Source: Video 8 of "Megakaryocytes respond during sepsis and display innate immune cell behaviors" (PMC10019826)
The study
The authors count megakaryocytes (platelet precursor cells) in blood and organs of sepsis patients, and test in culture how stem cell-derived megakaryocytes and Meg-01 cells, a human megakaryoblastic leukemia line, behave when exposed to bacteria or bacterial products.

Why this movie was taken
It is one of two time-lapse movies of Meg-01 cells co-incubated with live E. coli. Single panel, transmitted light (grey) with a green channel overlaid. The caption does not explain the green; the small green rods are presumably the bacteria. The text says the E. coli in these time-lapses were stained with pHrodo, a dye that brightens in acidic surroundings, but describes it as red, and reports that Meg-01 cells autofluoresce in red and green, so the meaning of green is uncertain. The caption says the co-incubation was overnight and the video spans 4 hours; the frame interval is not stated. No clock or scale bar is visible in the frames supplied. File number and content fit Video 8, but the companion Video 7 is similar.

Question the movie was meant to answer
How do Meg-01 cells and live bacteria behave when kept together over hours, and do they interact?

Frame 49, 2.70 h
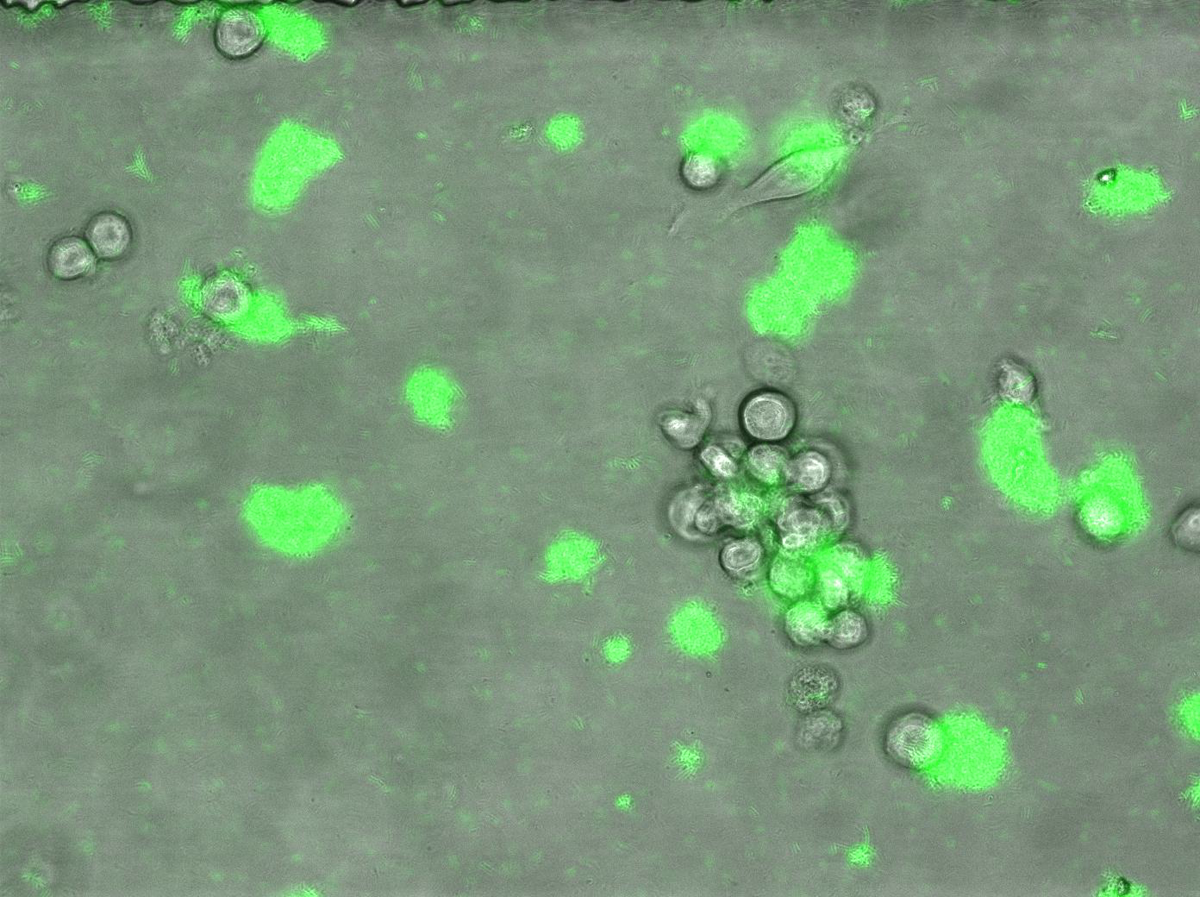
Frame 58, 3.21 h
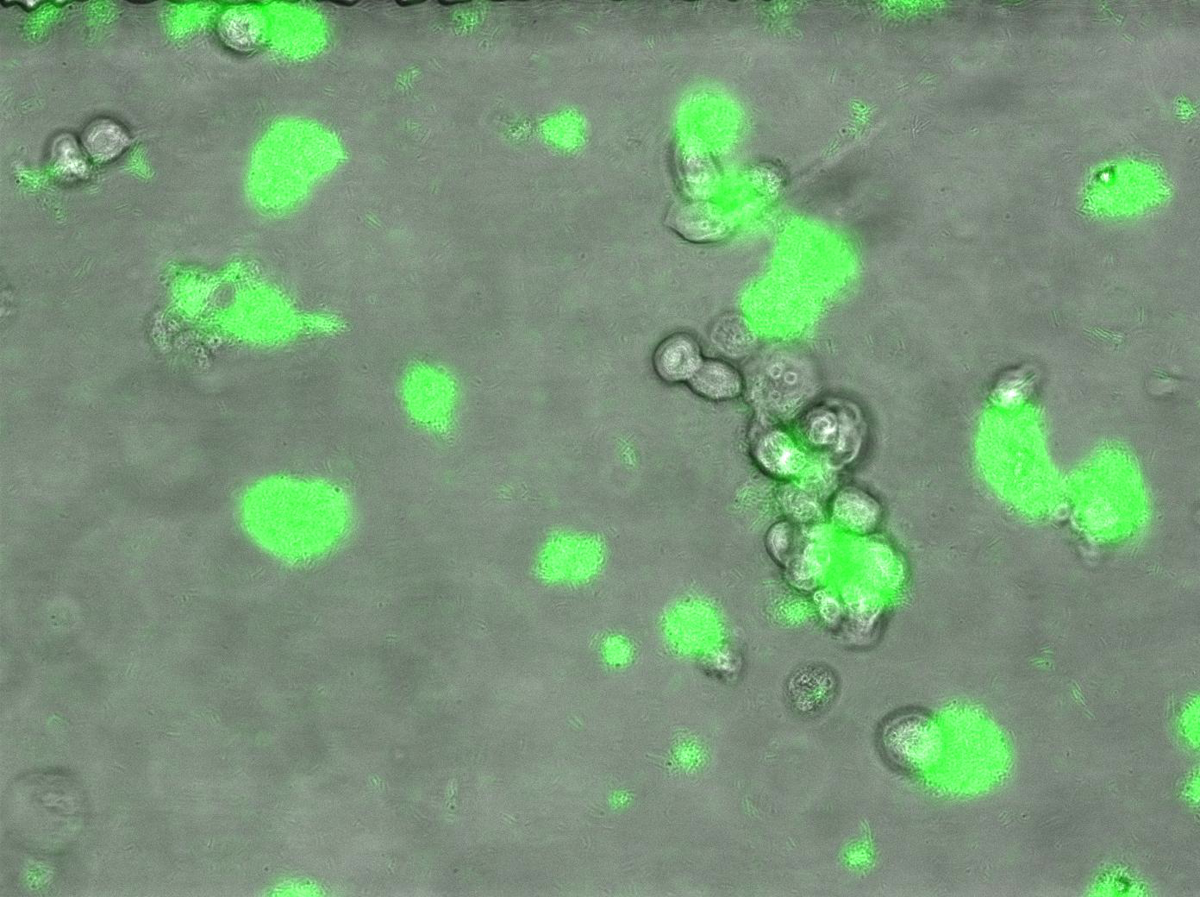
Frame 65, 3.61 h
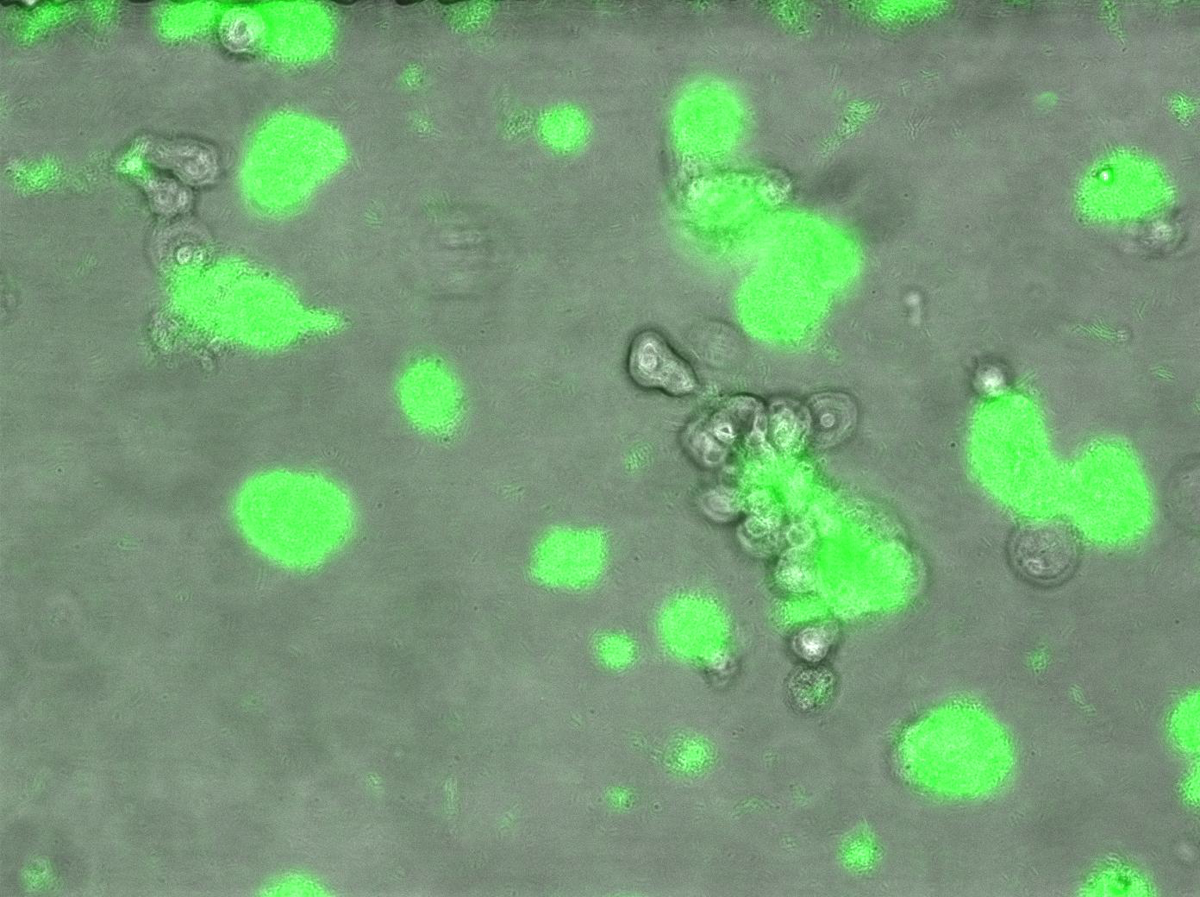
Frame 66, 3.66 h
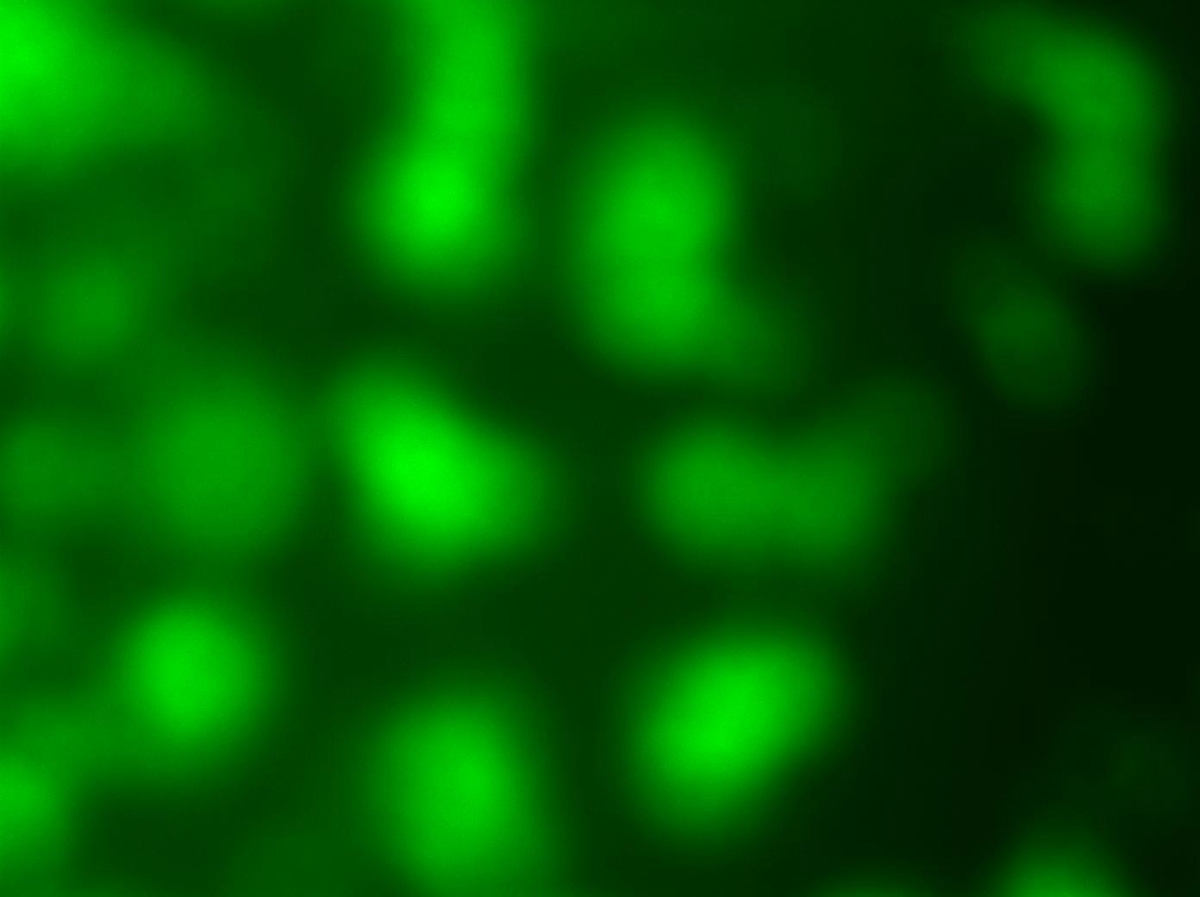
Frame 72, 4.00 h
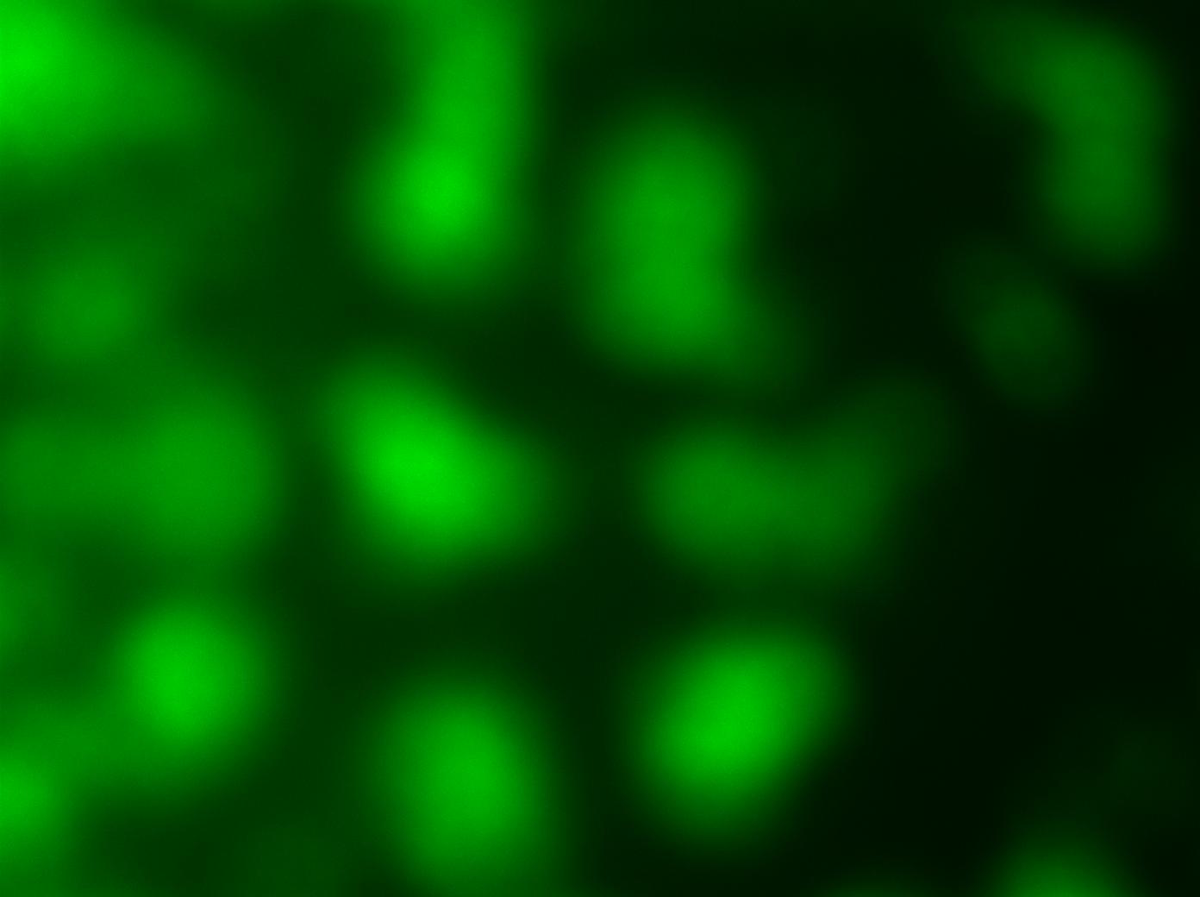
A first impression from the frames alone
Several mass-contacting Meg-01 cells lose their outlines within about half an hour after long stable contact. Seen: the cell on the lower mass stays round beside bacteria from about 1.13 to 3.21 h, then turns granular, pales with a bulge by 3.38 h and is no longer visible by 3.61 h. The cell overlapped by the right paired mass is a clear bright round body to 3.04 h, leaves only a ragged remnant at the edge by 3.15-3.21 h, and is then lost. The wedged cell in the smaller cluster loses its outline in the same window. The notes do not describe the paired-mass loss. Inference: similar timing after different contact durations suggests a shared threshold, such as secreted toxin, acid or oxygen depletion at high bacterial density, more than time since contact. Alternatives are overgrowth hiding intact cells, focus change, or coincidence, since only three cells are involved.

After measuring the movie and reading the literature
Three cells beside bacterial clumps break up together
Three of about seven separate human leukemia cells touching E. coli clumps lost their sharp outlines within roughly 20 minutes of each other after one and a half to two hours of contact, while at least two others did not, so a shared trigger is possible but untested.

The cause proposed by the first reader, a shared toxin, acid or oxygen threshold, cannot be tested here: there is no death dye, pH reading, conditioned medium or second strain. What can be tested is whether the cells really break down, and when.

They do. Meg-01 cells lie among E. coli that gather into dense masses. The red and blue channels keep the transmitted-light picture, so one can look through the green. The lower-mass cell turns from a smooth disc to an irregular, granular, lobed body and ends as a faint remnant. The paired-mass cell fades with fragments at its edge; the wedged cell shrinks, blebs and goes. Outline contrast falls from about 52-76 to 7-13 grey levels in 3 of 3 named cells, while a top-edge contact cell keeps 64-78, cell-free masses give about zero, and global sharpness is steady.

Half-loss times are near 3.0, 3.2 and 3.3 h. Contact had lasted about 1.3 to 2.2 h, so clock time is tighter than contact age, for three cells. The masses, nearly static to frame 44, then grow together, with losses half an hour or more later. That is compatible with a culture-wide change.

Several results go against one threshold. Of about seven separately visible contact cells, three were lost, two deformed unmeasured, and two remained compact: the top-edge cell, after at least 2.1 h of contact, and a shrunken cell on the largest measured mass. The wedged cell was already declining by 2.76 h. Other cells were granular before 2.2 h. An automatic ring count falls from 18-25 to 11-17, but mostly inside the crowded cluster; isolated rings, 7-12 then 6-9, overlap. So I do not claim a field-wide wave, and chance remains a serious rival.

Video 7, with sparse bacteria, still has many outlined cells at its end, under different imaging. Video 6 shows fragmentation without bacteria.

The paper already says bacteria overwhelm cells in Video 8 and shows Meg-01 lysis with E. coli in fixed samples. Its Methods mention beta-hemolytic E. coli in another assay; use here is unstated. Hemolytic E. coli kill other human cells in about 2.5-3 h. What is left as new is the single-cell timing and the survivors. I judge the observation confirmed, the shared-trigger reading only partly supported, and the case an example of familiar bacterial killing. The deciding test is a death dye with conditioned medium against washed bacteria, scoring every cell blind.

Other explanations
1) Coincidence or selection in a gradually dying population: about 30%. For: three chosen cells, earlier losses, survivors, isolated-ring count overlapping before and after. Against: close half-loss times and the total ring drop, itself dominated by the cluster. 2) Local toxicity timed by contact: about 10%. Against: contact ages differ more than loss times and the top-edge cell outlasts two of them; n=3, starts uncertain. 3) Overgrowth hiding intact cells: about 5%; no ring beneath the masses in red+blue. It may still affect the cluster ring count. 4) Focus or z shift: about 5%; sharpness and bead steady through the losses, though one cell lifting away is hard to exclude, chiefly the paired cell. 5) Apoptosis or chromatin-web release rather than passive lysis: compatible with the shapes, cannot be separated without dyes; a subtype of cell breakdown, not a separate share. 6) Phototoxicity: untested contributor. 7) Cells drifting off: pale swollen bodies appear near the wedged site (f59) and paired site (f62-63), checks, entering from out of focus; neither linked to the lost cells nor excluded.

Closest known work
Nearest opened, host paper: PMC10019826, same movie; reports overwhelm and lysis, not timing or survivors. Nearest opened elsewhere: PMC8550376 (passages): E. coli CFT073 causes rounding and detachment of A498 cells after 3 h and LDH release from A498, THP-1 and J774A.1 at about 2.5 h, largely hemolysin-dependent; similar time scale and outcome, but other cells, a known strain, populations. PMC8778525 (passages): purified alpha-hemolysin causes slight shrinkage, then swelling and lysis of red cells. PMC3116868, PMC13712033: abstracts only. Searches for Meg-01 or megakaryocyte killing by live E. coli found no closer paper. Left as new: only the single-cell timing in three Meg-01 cells and the presence of survivors.

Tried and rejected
Hiding by green overlay: rejected for the three cells. Global focus change: rejected. One fixed mass-size threshold: not supported, because a cell on the largest measured mass stays compact. Field-wide synchronous wave from the ring census: not upheld, since isolated counts overlap and the drop is mostly in the cluster. Linking lost cells to pale 'ghosts': dropped, no continuous tracks. Final eight frames as later biology: rejected as a different image.

